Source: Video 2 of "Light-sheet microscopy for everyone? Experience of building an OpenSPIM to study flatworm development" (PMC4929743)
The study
The authors build their own light-sheet microscope (OpenSPIM, lit from two sides) and test it on fixed and living embryos and larvae of the polyclad flatworm Maritigrella crozieri, whose embryos are yolky and rather opaque.

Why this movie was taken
It tests the microscope for long live imaging. Left: one living embryo without egg-shell, injected at the one-cell stage with mRNA for H2B-GFP (nuclei) and CAAX-GFP (membranes); both are GFP, shown in one grey channel. It is mounted in low-melting agarose in a plastic tube at room temperature and seen from the animal pole, as a single-view stack (94 slices, 3 µm apart) per time-point. Intervals lengthen from 90 s early to 7 min late, so playback is not uniform in time. Red text: cell stage, from manual nuclear counts; cyan: hours post oviposition (about 24 to 42 h). Right: selected still scanning electron micrographs of other, fixed embryos at matching stages; the live view is a mirror image relative to these. Scale bars 50 µm.

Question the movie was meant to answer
How do the cells and nuclei of the living embryo change over this period, and how does it compare with fixed embryos?

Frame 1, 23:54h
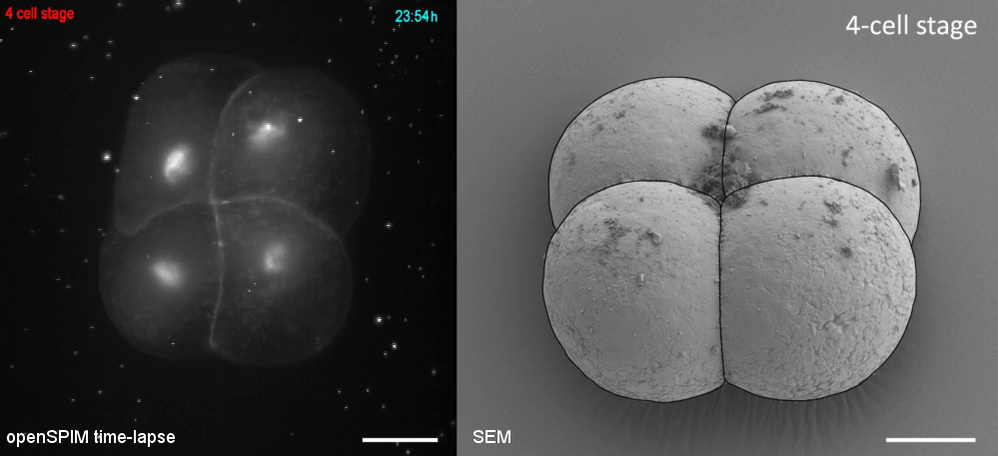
This is a four-cell polyclad embryo, whose large, yolky blastomeres divide by spiral cleavage. In spiralians generally, these four cells found the embryo's quadrants, then bud successive quartets of smaller micromeres toward the animal pole, with spindles tilted alternately clockwise and anticlockwise. Each division splits the existing cytoplasm, so cells multiply without the embryo needing to grow. Translated from the injected mRNA, H2B-GFP follows the chromatin and CAAX-GFP the plasma membranes, so the movie can reveal division timing, spindle orientation and cell packing. The fixed embryos test whether the injected, shell-free, illuminated embryo keeps normal geometry; because the live view is mirrored, the spiral's apparent handedness is reversed.

At 23:54 h the blastomeres are similar in size and pressed together along CAAX-marked contacts that converge near the animal pole, broadly matching the SEM arrangement. Each holds one compact, irregular H2B mass and none shows a cleavage furrow, so the third cleavage has not visibly begun to cut the cells. The elongated, folded chromatin in several cells suggests condensation, probably entry into mitosis, but lobed interphase nuclei blurred by yolk could look similar. A single frame cannot decide this, nor identify which quadrant is which.

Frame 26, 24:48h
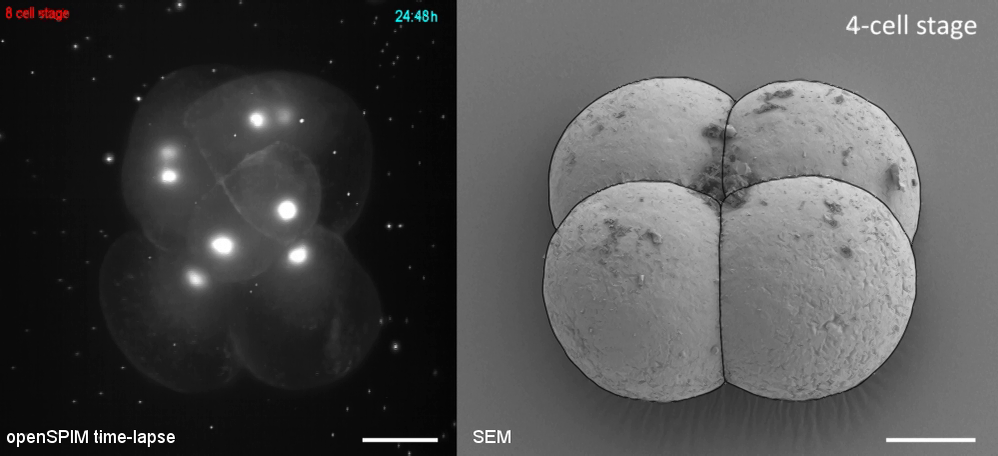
The embryo is undergoing its third cleavage, budding the first quartet of smaller micromeres toward the animal pole, but out of step. The H2B-marked chromatin of all four blastomeres first compacts, supporting the earlier mitosis reading. Two neighbouring cells separate their chromatids between 24:19 and 24:30 h, and by 24:39 h CAAX-marked membrane encloses two micromeres. The other pair shows split chromatin only at 24:48 h, so there are eight chromatin masses but only two clearly formed micromeres. The early pair may be sisters sharing a cell-cycle delay; their lineage is not shown.

In all four cells the brighter, presumably shallower chromatin mass is displaced anticlockwise from its dimmer partner. Corrected for mirroring, that is clockwise, as expected of spiralian third cleavage. Spindles shifted toward the animal pole probably give micromeres little yolk. The early micromeres' chromatin has since enlarged, consistent with nuclei re-forming. The SEM still shows four cells, so it cannot test this geometry.

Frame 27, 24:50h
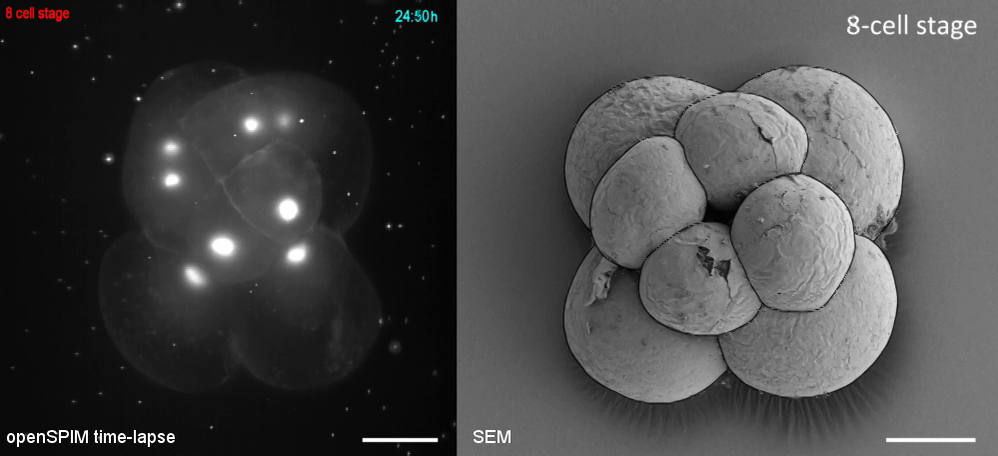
The two later blastomeres are in anaphase, their spindles still pulling sister chromatids apart. In about two minutes the gap between their H2B-marked masses widens by several micrometres in projection, to roughly 20 µm. Each brighter mass keeps its anticlockwise offset, as the spiral reading predicts. Spindle elongation and shortening kinetochore fibres could both contribute, but the spindle is unlabelled. No CAAX-marked furrow yet encloses these two micromeres, so the eight-cell label, based on nuclei, runs ahead of cytokinesis. The early pair barely changes, consistent with cells already past division.

The SEM panel now shows another fixed embryo at a completed eight-cell stage. Its four smaller cells nest around the animal pole, near the furrows between the larger ones, a packing that probably increases contact between the tiers. This is the arrangement the live embryo appears to be approaching, although the still cannot show which micromere came from which macromere.

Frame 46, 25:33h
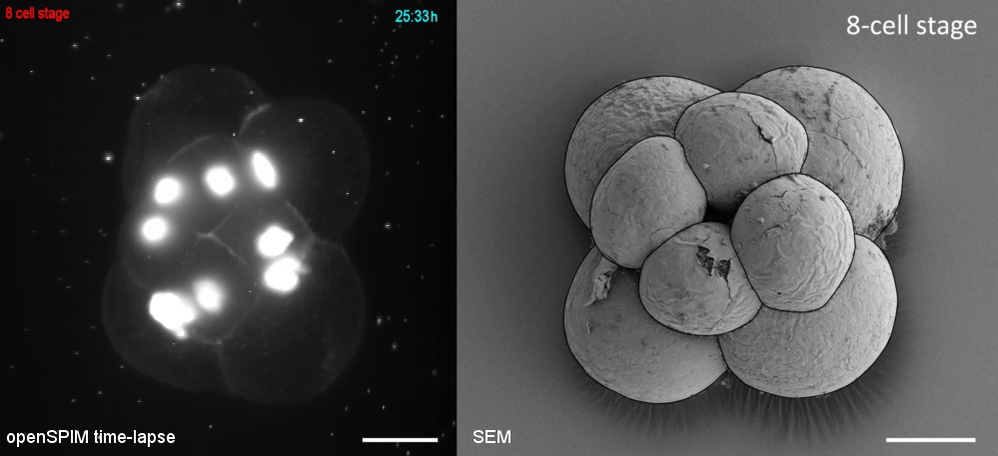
The embryo finishes third cleavage and enters interphase with eight enclosed cells. By 24:57–25:04 h the CAAX-marked outlines of the two later micromeres bulge above their macromeres, so cytokinesis follows within roughly 15 minutes of anaphase. The four micromeres now fit together as a cap, with contacts meeting in a Y near the animal pole. This approaches the SEM packing, and the adhering cells probably settle into the furrows below.

The nuclei re-form in the same staggered order. The later pair's four H2B masses first dim as chromatin decondenses or sinks deeper, then swell and brighten from about 25:13 h, while the early pair's nuclei were already large. Re-formed nuclei probably import newly translated H2B-GFP, and replicating DNA may incorporate it. The early macromeres' nuclei become lobed and at least as bright as their micromere sisters', perhaps by rising toward the animal surface, so brightness no longer separates the tiers. No nucleus divides again.

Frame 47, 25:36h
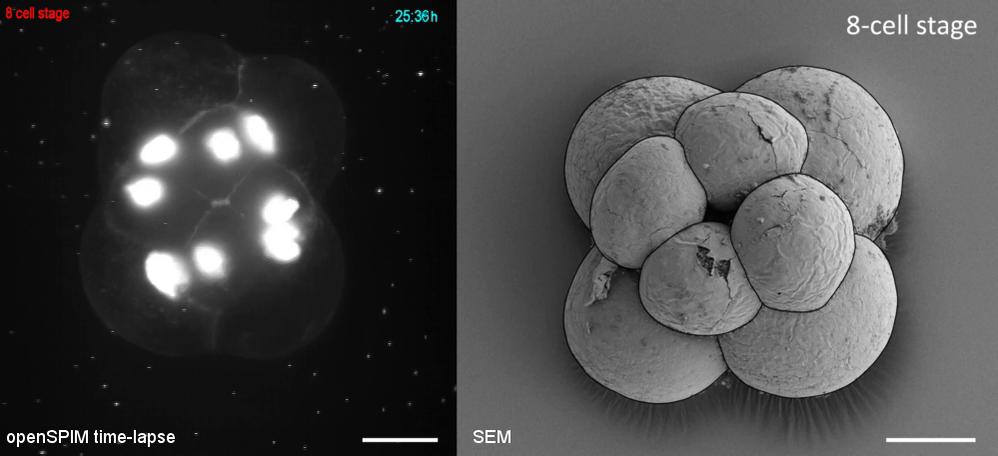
The embryo remains in eight-cell interphase: all eight H2B-marked nuclei persist, and none separates into daughter masses. The viewing angle has changed, because the debris fixed in the agarose around the embryo takes up an entirely new pattern as well; the sample was probably re-positioned between these frames, so neither the cells nor the embryo need have moved on their own. The macromere outlines now lie differently beneath a more centred micromere cap, and the nuclei look larger and more pointed. Some swelling and H2B-GFP import may continue, but the new angle could explain the step by itself. The touching nuclei of one early micromere and macromere merge only in projection.

This view refines the earlier Y-shaped contact: the CAAX-marked membranes form a short bridge with arms at both ends, so two opposite micromeres meet while the other two stay apart. Adhesion and cortical tension would favour such paired three-way junctions over a four-cell point. The SEM embryo has a small gap there, perhaps from natural variation, weaker adhesion or shrinkage during preparation.

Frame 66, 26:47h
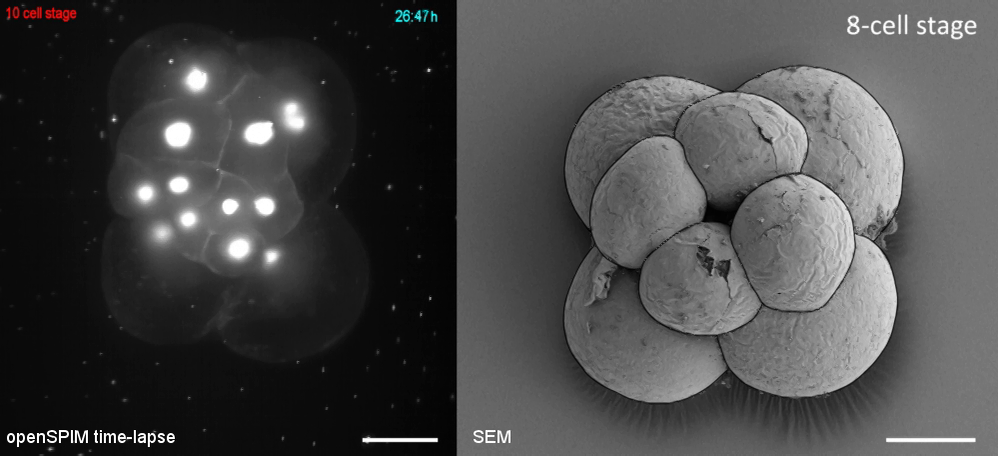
The embryo is in its fourth cleavage, and the quadrants that led the third lead again, which supports a heritable cell-cycle offset. Their four nuclei collapse into compact H2B masses by 26:07 h, while the lagging four stay large and rounded until after that, condensing by 26:20 h. Nuclear-envelope breakdown probably adds to the shrinkage by releasing unbound H2B-GFP.

Within the leading quadrants, macromeres precede micromeres: both macromeres have split chromatin by 26:34 h, both micromeres by 26:47 h. In each macromere the brighter daughter mass is now offset clockwise, anticlockwise after mirror correction. This reverses the third cleavage, as expected for spiral cleavage budding a second micromere quartet. CAAX-marked outlines bulge around these brighter masses, suggesting cytokinesis.

One lagging macromere shows two-lobed chromatin, probably early anaphase; the other three lagging cells remain unsplit. At least twelve chromatin masses are present, so the ten-cell label now trails nuclear division. The SEM embryo still shows eight cells, so it cannot test this reversal.

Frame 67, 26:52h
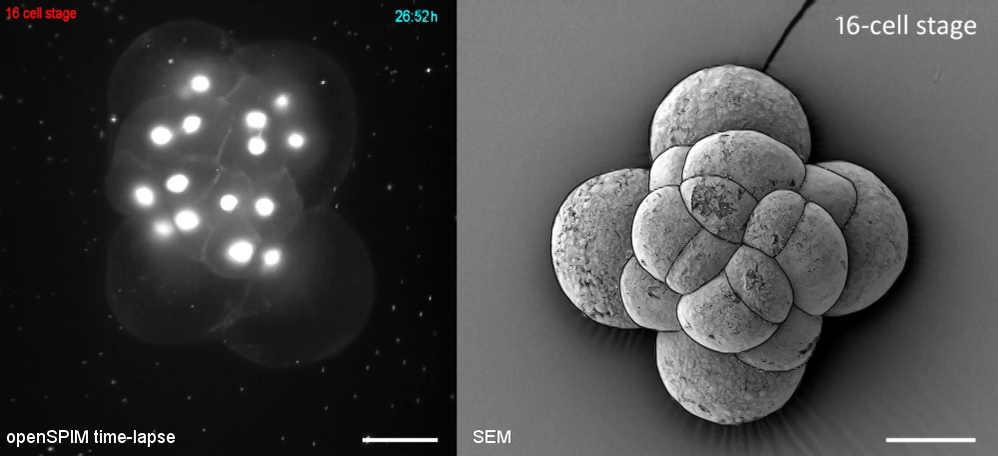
The lagging quadrants now pass through anaphase, bringing the fourth cleavage close to complete within about five minutes. Both lagging micromeres have split their H2B-marked chromatin into masses about 17–22 µm apart, and the two-lobed macromere's chromatin has opened from about 10 to 28 µm, confirming early anaphase. The leading cells' masses barely move, so their chromatid separation is probably over.

The other lagging macromere divides last. A dim second mass has just appeared about 11 µm from its bright one, probably the deeper sister, so macromeres do not always visibly precede micromeres. With it I count sixteen masses, matching the label.

In the other newly split cells, the mass nearer the animal pole is offset clockwise, or anticlockwise after mirroring, extending the reversed spiral to these quadrants. The fixed sixteen-cell embryo agrees: if cells sharing straight borders are sisters, its smaller polar micromeres sit anticlockwise of their larger partners, with second-quartet micromeres tucked beneath.

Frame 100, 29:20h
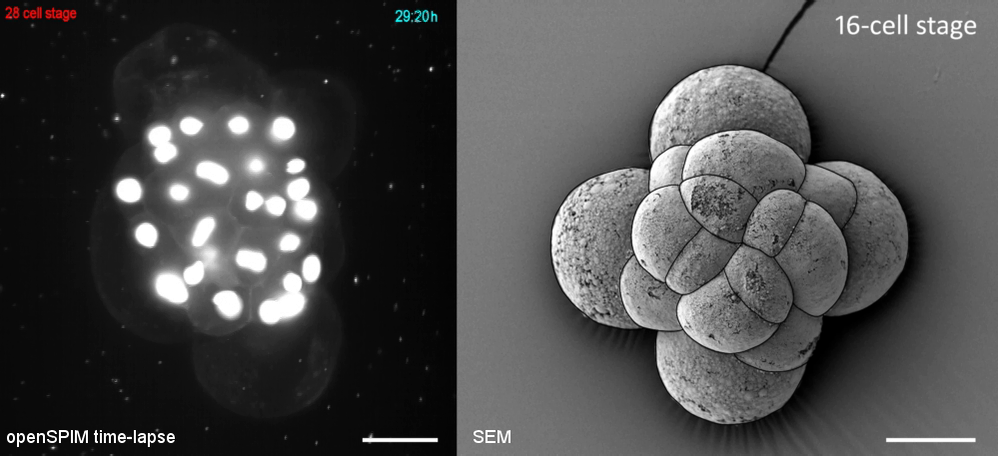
The embryo completes a full cell cycle and is now well into its fifth cleavage, with the cells around the animal pole dividing last. By 27:19 h I can distinguish about sixteen H2B-marked nuclei, so the fourth cleavage is complete. They swell and brighten until about 28:03 h, presumably as they re-form, replicate DNA and import H2B-GFP. Several turn jagged by 28:30 h, and many have split into small masses by 28:57 h. The roughly two-hour spacing persists.

During these divisions one yolky macromere pushes out a smooth, CAAX-outlined bulge about 30 µm across. It appears at 28:48 h, stands out furthest at 29:06 h and is drawn back by 29:15 h. No nucleus is visible in it, so it is a transient bleb rather than a new cell. Macromere blebbing is reported in this species as the third quartet forms [PMC6588950], probably because contractile cortex squeezes the cytoplasm.

At 29:20 h most peripheral daughter nuclei are rounded. Around the pole, one chromatin mass has separated into two about 15 µm apart, while three are elongated bars, probably metaphase plates or early anaphase. These are likely the four animal-most first-quartet micromeres: twelve divided cells plus four late ones would give the labelled 28. The delay now follows cell position as well as quadrant. The sixteen-cell SEM cannot test spindle direction here.

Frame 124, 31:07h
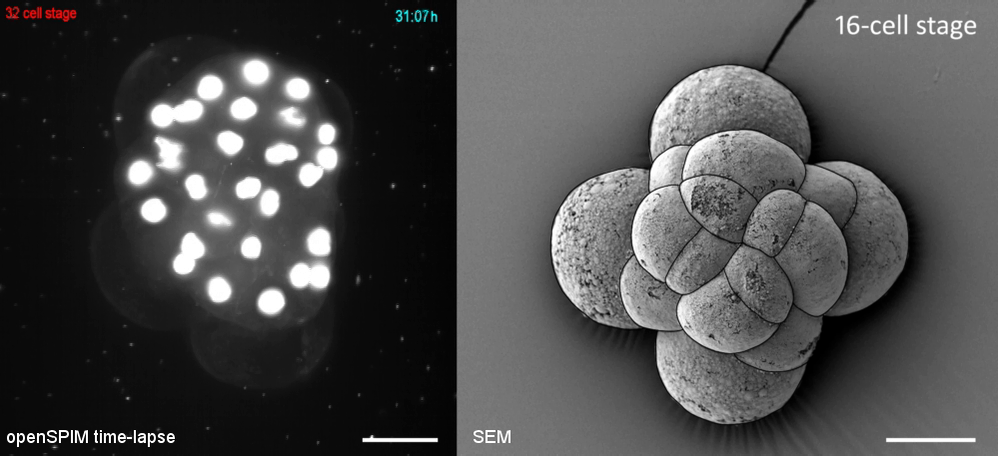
The animal-most micromeres finish the fifth cleavage, then most cells rest in interphase until the first few re-enter mitosis. By 29:37 h, the three bars have each given two H2B masses about 30 µm apart, roughly perpendicular to the bar, so they were metaphase plates. With the pair already split, eight nuclei surround the pole. In all four pairs the more polar daughter lies anticlockwise of its sister, or clockwise after mirroring. The spiral has therefore reversed again, probably through alternating spindle tilt. A thin, presumably CAAX-marked line crosses midway between one sister pair from 29:55 h, consistent with a new contact.

While the cap rests, at least four broad, blurred nuclei near its margins fade from view between about 30:04 and 30:49 h without visibly splitting, while sharper neighbours stay bright. In this species the macromere nuclei move at the 32-cell stage from the animal side to the vegetal pole, before dividing there into large yolky fourth-quartet cells and tiny macromeres [PMC6588950]. The fading is probably that descent, out of this view's reach.

The polar splits would complete 32 cells, so the label, changed only at 31:07 h, probably lags. At 31:07 h two peripheral chromatin masses turn jagged and a third forms a short bar near the pole, suggesting the sixth round begins in only a few cells. Their lineage is unclear.

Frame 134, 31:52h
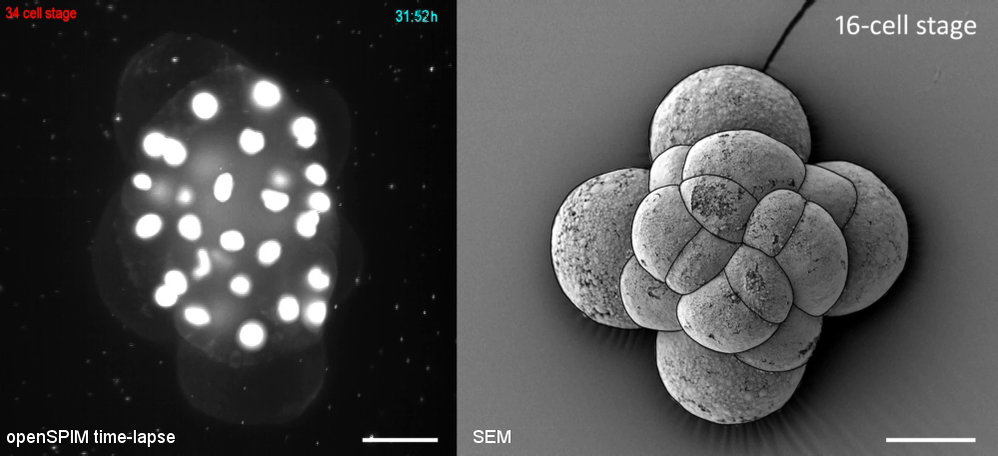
The embryo starts its sixth round of division in only a few cells, so the previous note's three mitotic candidates were real. Both jagged peripheral chromatin masses tighten into bars by 31:16–31:21 h, then split by 31:38 h. In one, the sister H2B masses move from about 13 to 30 µm apart by 31:52 h, fastest in the first five minutes, as expected of anaphase. The cell nearer the pole divides earlier, its compact mass replaced by 31:29 h by a brighter and a dimmer spot. Two further peripheral nuclei turn jagged at 31:21–31:29 h and then compact without a clear split, suggesting the next entrants. Most polar nuclei stay smooth, so earlier synchrony gives way to cell-specific timing.

Meanwhile the embryo itself moves. It lengthens from about 260 to 285 µm by 31:43 h, and the yolky cells' outlines shift and ripple while debris in the agarose stays still. A broad, unresolved H2B glow spreads beneath the cap from about 31:25 h. In this species contractile waves and elongated macromeres accompany formation of the fourth quartet at the vegetal pole [PMC6588950], so the macromeres may be dividing out of sight; no such division is visible here.

Three visible splits would make 35 cells if all 32 were present, and hidden ones would add more, so the label of 34 is uncertain. Cytokinesis is not resolved.

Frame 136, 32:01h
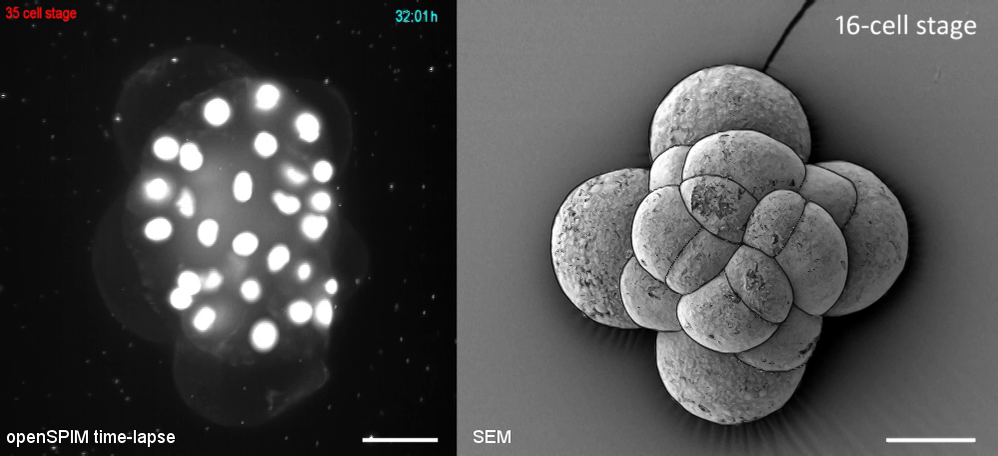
The embryo adds another sixth-round division, so cells still enter one at a time rather than as a synchronous tier. At one edge, a compact chromatin mass, probably one of the suspected next entrants, splits by 31:56 h; its H2B-marked sister masses move from about 14 to 21 µm apart by 32:01 h, as expected of anaphase. This fits the label rising from 34 to 35. Both masses stay small, so re-formed nuclei are not yet evident.

The cells that split earlier cannot yet be said to have left mitosis. One outer sister seems to swell, but a blurred, deeper nucleus brightens beside it and overlaps it, so the apparent growth need not be nuclear re-formation. A faint daughter nearer the pole lengthens and brightens, although rising toward the surface would do the same. Central nuclei shift roughly 13 µm while the outer ones move less and the debris in the agarose does not move, so the embryo is rolling; this may also have brought the deeper nucleus into view. Most polar nuclei remain smooth and in interphase. No new furrow is resolved.

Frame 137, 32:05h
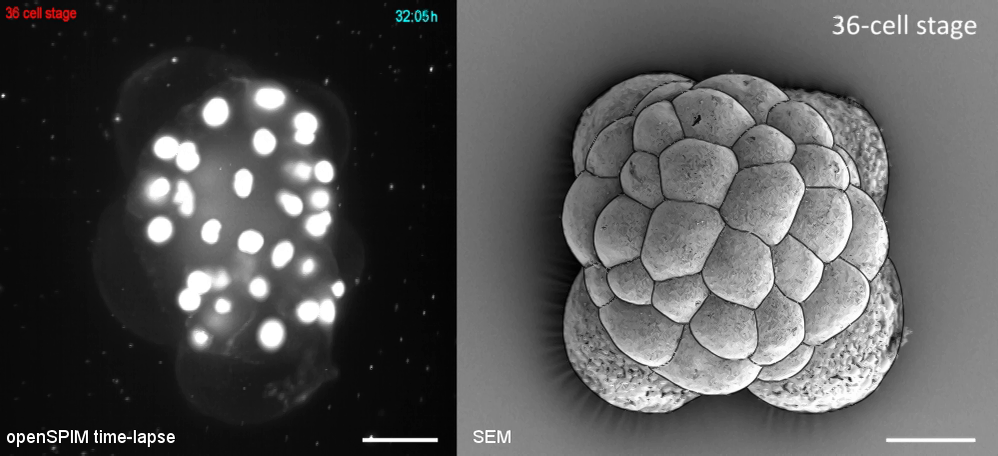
The embryo adds one more staggered sixth-round division. Near the edge, a compact, slightly elongated chromatin mass, probably the other suspected next entrant, gives two small H2B-marked masses about 26 µm apart within four minutes. They separate roughly along its earlier long axis, so it may already have been in early anaphase. This fits the label rising from 35 to 36. A broad haze beneath them was there by 31:43 h, before the split, so it is more likely a deep nucleus than H2B-GFP freed by this mitosis. No furrow is resolved. Another peripheral nucleus lengthens, which could be an early division or overlap. The four nuclei around the pole remain compact and undivided.

The new SEM embryo, fixed at 36 cells, shows what the nuclei cannot: a continuous micromere sheet over large, pitted, probably yolky cells. In this species the embryo is reported to reach 36 cells once the fourth quartet has formed; those large cells would then be 4a–4d, and the true macromeres four tiny cells at the hidden vegetal pole [PMC6588950]. In the SEM, four broad cells surround the animal pole, two of them meeting along a short bridge with no gap. This supports paired three-way junctions as the adhesive packing, and makes the eight-cell gap look stage- or specimen-specific.

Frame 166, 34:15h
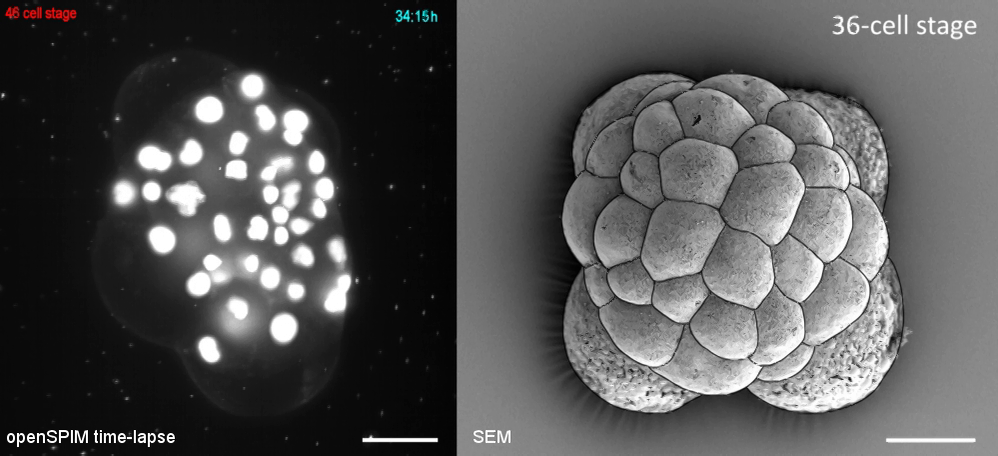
The embryo keeps adding cells through staggered divisions, now including cells close to the animal pole. The label rises from 36 to 46 in 130 minutes. An outer cell whose chromatin had formed a bar splits at 32:37 h, its masses parting across the bar's long axis. Beside the pole, a short H2B-marked bar then gives two masses about 25 µm apart, roughly perpendicular to it, by 33:08 h, so it was a metaphase plate. Neighbours follow, leaving a cluster of small nuclei on that side by 33:30 h.

The long-smooth central nuclei now divide in turn. One turns jagged at 33:08–33:13 h, compacts and splits by 33:39 h; a second splits by 33:53 h, and a third separates into a pair by 34:15 h. Several large, round outer nuclei do not divide, so timing probably depends on lineage, perhaps through inherited cytoplasm.

The nuclei crowd a cap of similar extent, consistent with cleavage without growth. Small daughter nuclei may reflect recent division or smaller cells. A ragged peripheral mass could be condensing chromatin or overlap. The unchanged 36-cell SEM cannot test these divisions.

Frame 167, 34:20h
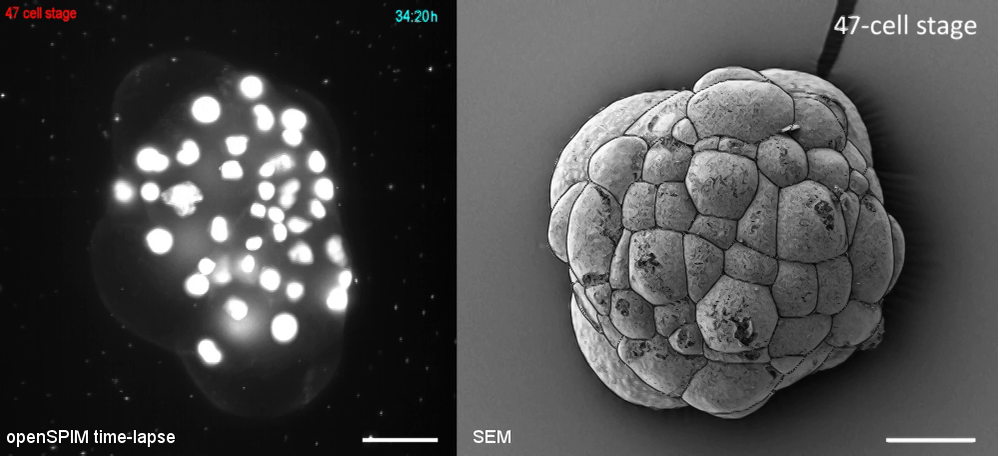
The embryo completes one more staggered division close to the animal pole. A lobed chromatin mass there is replaced by two compact H2B-marked masses about 22 µm apart, so its sister chromatids separated within five minutes, as expected of anaphase. This fits the label rising from 46 to 47; the new cell boundary is not resolved. The ragged peripheral mass stays ragged and unsplit, so it could still be slowly condensing chromatin or overlapping nuclei, while the large, round outer nuclei remain undivided.

The newly shown fixed embryo, at 47 cells, suggests what these polar divisions produce. Four small cells meet at the centre, flanked by four much larger, domed ones, where the 36-cell embryo had four broad cells. Unequal division of those broad cells would explain this, probably through off-centre spindles, although parentage cannot be read from different embryos. Less of the large yolk-rich cells, by this stage the fourth quartet, is exposed, consistent with the micromere sheet spreading, but orientation could contribute.

